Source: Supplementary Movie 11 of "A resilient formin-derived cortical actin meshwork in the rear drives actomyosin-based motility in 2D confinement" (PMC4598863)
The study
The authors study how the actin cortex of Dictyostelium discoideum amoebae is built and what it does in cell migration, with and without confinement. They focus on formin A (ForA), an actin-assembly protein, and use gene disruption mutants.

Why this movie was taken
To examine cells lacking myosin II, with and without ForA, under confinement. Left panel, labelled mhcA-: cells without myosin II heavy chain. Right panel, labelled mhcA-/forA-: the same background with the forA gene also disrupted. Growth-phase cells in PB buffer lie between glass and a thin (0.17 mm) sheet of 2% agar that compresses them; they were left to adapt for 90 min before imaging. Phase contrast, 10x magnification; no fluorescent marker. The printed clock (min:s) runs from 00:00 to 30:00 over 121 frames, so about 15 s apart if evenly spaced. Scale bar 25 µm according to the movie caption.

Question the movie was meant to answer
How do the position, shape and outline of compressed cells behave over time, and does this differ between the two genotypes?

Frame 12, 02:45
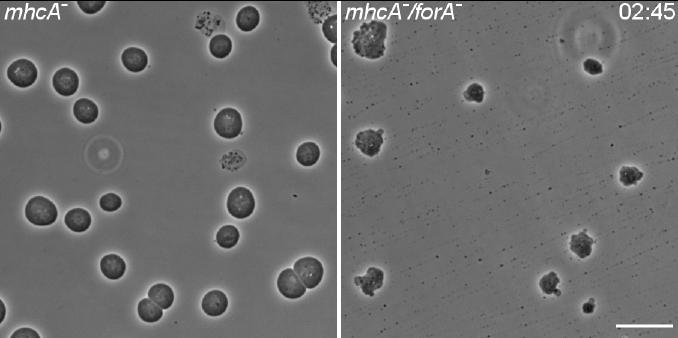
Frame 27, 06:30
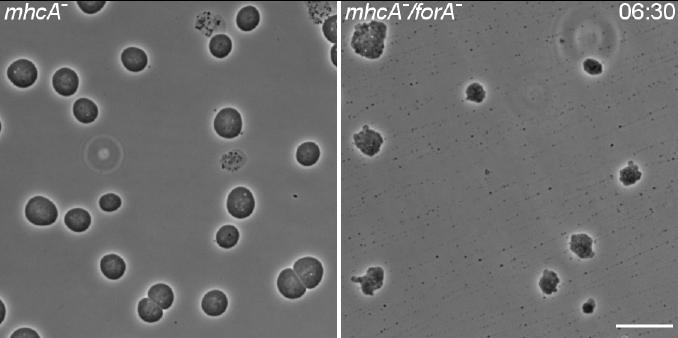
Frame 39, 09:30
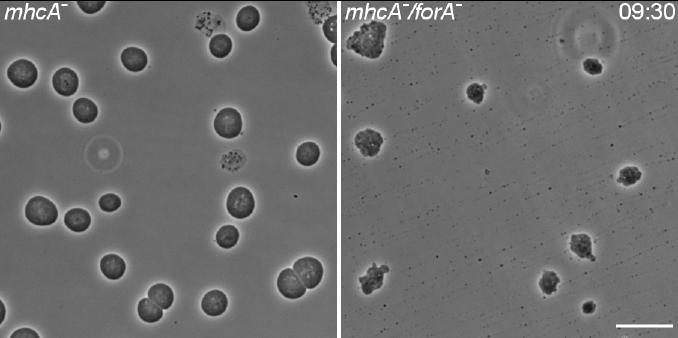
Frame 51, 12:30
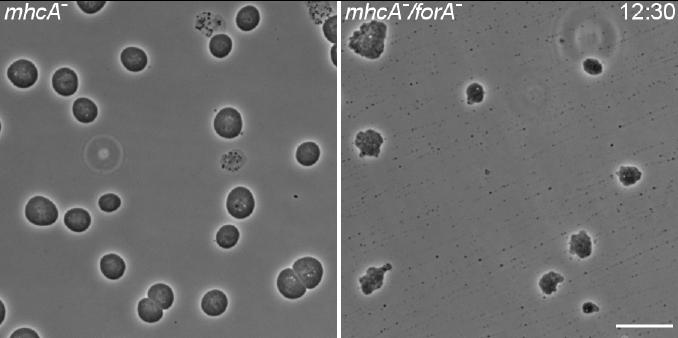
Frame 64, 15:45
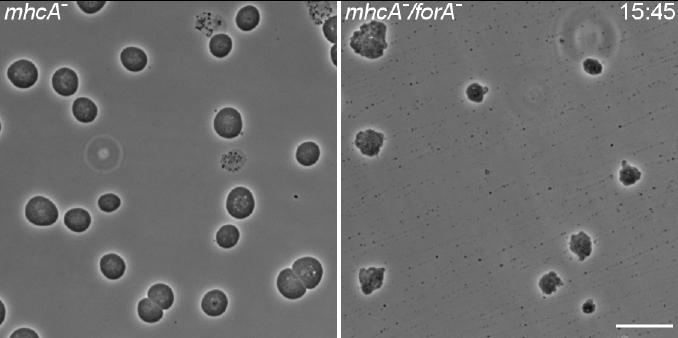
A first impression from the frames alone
Arms follow a repeated course, from broad lobe to knob on a narrow neck to thin taper, without myosin II. Seen: the arm on the outer side (about 03:15-06:45), the arm on the opposite upper side (09:15-14:30) and the lower arm (23:00-30:00) each develop a knob on a narrower base. In the second and third the knob then shrinks and leaves a point or thin tail. Other cells also form necked knobs. Established: necks usually call for cortical contraction, but Laplace pressure can thin a cytoplasmic bridge passively, as proposed for late furrows in Dictyostelium cytokinesis. Inference: the neck may narrow through membrane and cortical tension like a draining tube, making these arms a myosin-independent model of neck thinning. An actin collar or a bleb capped by new cortex are alternatives.

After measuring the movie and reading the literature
Some squeezed amoeba arms neck without myosin II
In one squashed amoeba lacking both myosin II and formin A, all three long arms went from a broad lobe to a small knob on a stalk and then to a point, but across 15 arms in four cells the stalk clearly thinned before the knob in only five, so this is an occasional shape without myosin II and not a fixed programme.

What the idea needs most, a look at actin, membrane, cell height or tension in the neck, cannot be done with this movie. The test that could be done weakens it: with the same measurement on all 15 traced arms of four cells, the neck thins before the knob at every threshold in only 5 of 15. The rest are simultaneous, reversed or threshold-dependent. Simulated arms that narrow everywhere at once give no lag, so those five are not produced by the measurement, but the arms and time windows were picked by eye.

What is seen is real and modest. Under agar, amoebae without myosin II are smooth discs; without formin A as well they push out arms. In the lower-left cell 3 of 3 arms pass from lobe to knob on a neck to taper, while the cell's area stays within 2.2% and drift is negligible. Its second and third arms begin with heads near 4 um and necks of 3-4 um; both end below 2.3 um. The thin tail itself lies at the resolution floor. A clear knob is present in 4 of 15 arms. An automatic detector finds lasting constrictions in 1 of 8 double-mutant cells and in 0 of 14 separate mhcA- cells; smaller knobs are visible by eye elsewhere.

The arms also differ in how they narrow. One thins at its root, another keeps a wide root and becomes a cone. Tips still advance while the measured point narrows, so part of the neck may simply be where a wide head has moved on. A compressed wild-type cell shows a knob on a neck that refills, so this outline does not require loss of myosin.

Cause is untested. The genotype shows that myosin II is not required. Slow growth, and the report that confined myosin II-null cells make pseudopods without blebs, favour ordinary pseudopods that stall and are withdrawn. Passive draining remains possible, but cells are flattened, the gap is unknown, and the cytokinesis model that supports passive thinning says that agar-flattened cells need full myosin II.

The source paper reports these protrusions and shows their growth and disappearance in Fig. 6d,e; Figs 3 and 7 and Supplementary Fig. 5 add nothing on them. What remains new is a description of shape in a few arms, of low to moderate interest, with the draining-tube model neither shown nor excluded.

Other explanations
(1) Passive Laplace thinning like a draining tube, about 12% as sole cause: five neck-first arms and heads that empty without pinch-off fit; ten arms without that order, the cone of arm 3, and the flattened geometry of unknown gap height speak against. PMC3343096 says agar-flattened dividing cells need full myosin II.
(2) Moving head leaving a thin stalk, about 15%: tips advance 1.2-2.1 um while the fixed point narrows; arm 2's root narrowing speaks against it as the whole cause.
(3) Bleb recapped by cortex, about 5%: slow growth and myosin II absence speak against; no membrane/cortex images.
(4) Head held by adhesion or agar while the rest retracts, about 6%: untested.
(5) Focus, halo or threshold artefact, about 2%: stable area and drift speak against, except for widths under 1.7 um.
A different motor or an actin collar is not excluded and belongs to the favoured class.

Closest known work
Nearest: PMC4598863 (source, opened): the same protrusions and their absence in mhcA-; what is left is their shape course and a variable order. PMC3343096 (opened, passages): passive Laplace-like narrowing of Dictyostelium division furrows; different structure, and it says agar-flattened cells need full myosin II. PMC5051935 (opened, passages): myosin II-null cells in confinement use pseudopods and no blebs; no neck course. PMC7725310 (opened, passages): pseudopod kinetics in myoII-null and forAEH-null cells; no neck shape in the passages read. PMC4632591 (opened, passages): model of retraction of small-necked blebs. PMC3305346 (opened, passages): myosin II-null, non-adherent cells with local protrusive patches; no necks. PMC6397521 (Litschko 2019) requested, not available.

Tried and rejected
Rejected: a general neck-before-head order (robust in 5 of 15); a common basal collar (arm 3 is a cone). My first version reported order for six arms chosen by eye; the unselected test weakened it. An intermediate run of that test returned no output and was rerun. First knob finder was jittery on pale lobes. Fixed-base measure is confounded by the moving head and failed on short arms. Drift, repeated frames and area change were excluded. The 15 windows and directions were still set by eye, four cells only. Not possible here: actin, membrane, height, tension or turnover tests. Searches for necked protrusions without myosin found no direct match in titles and openings.

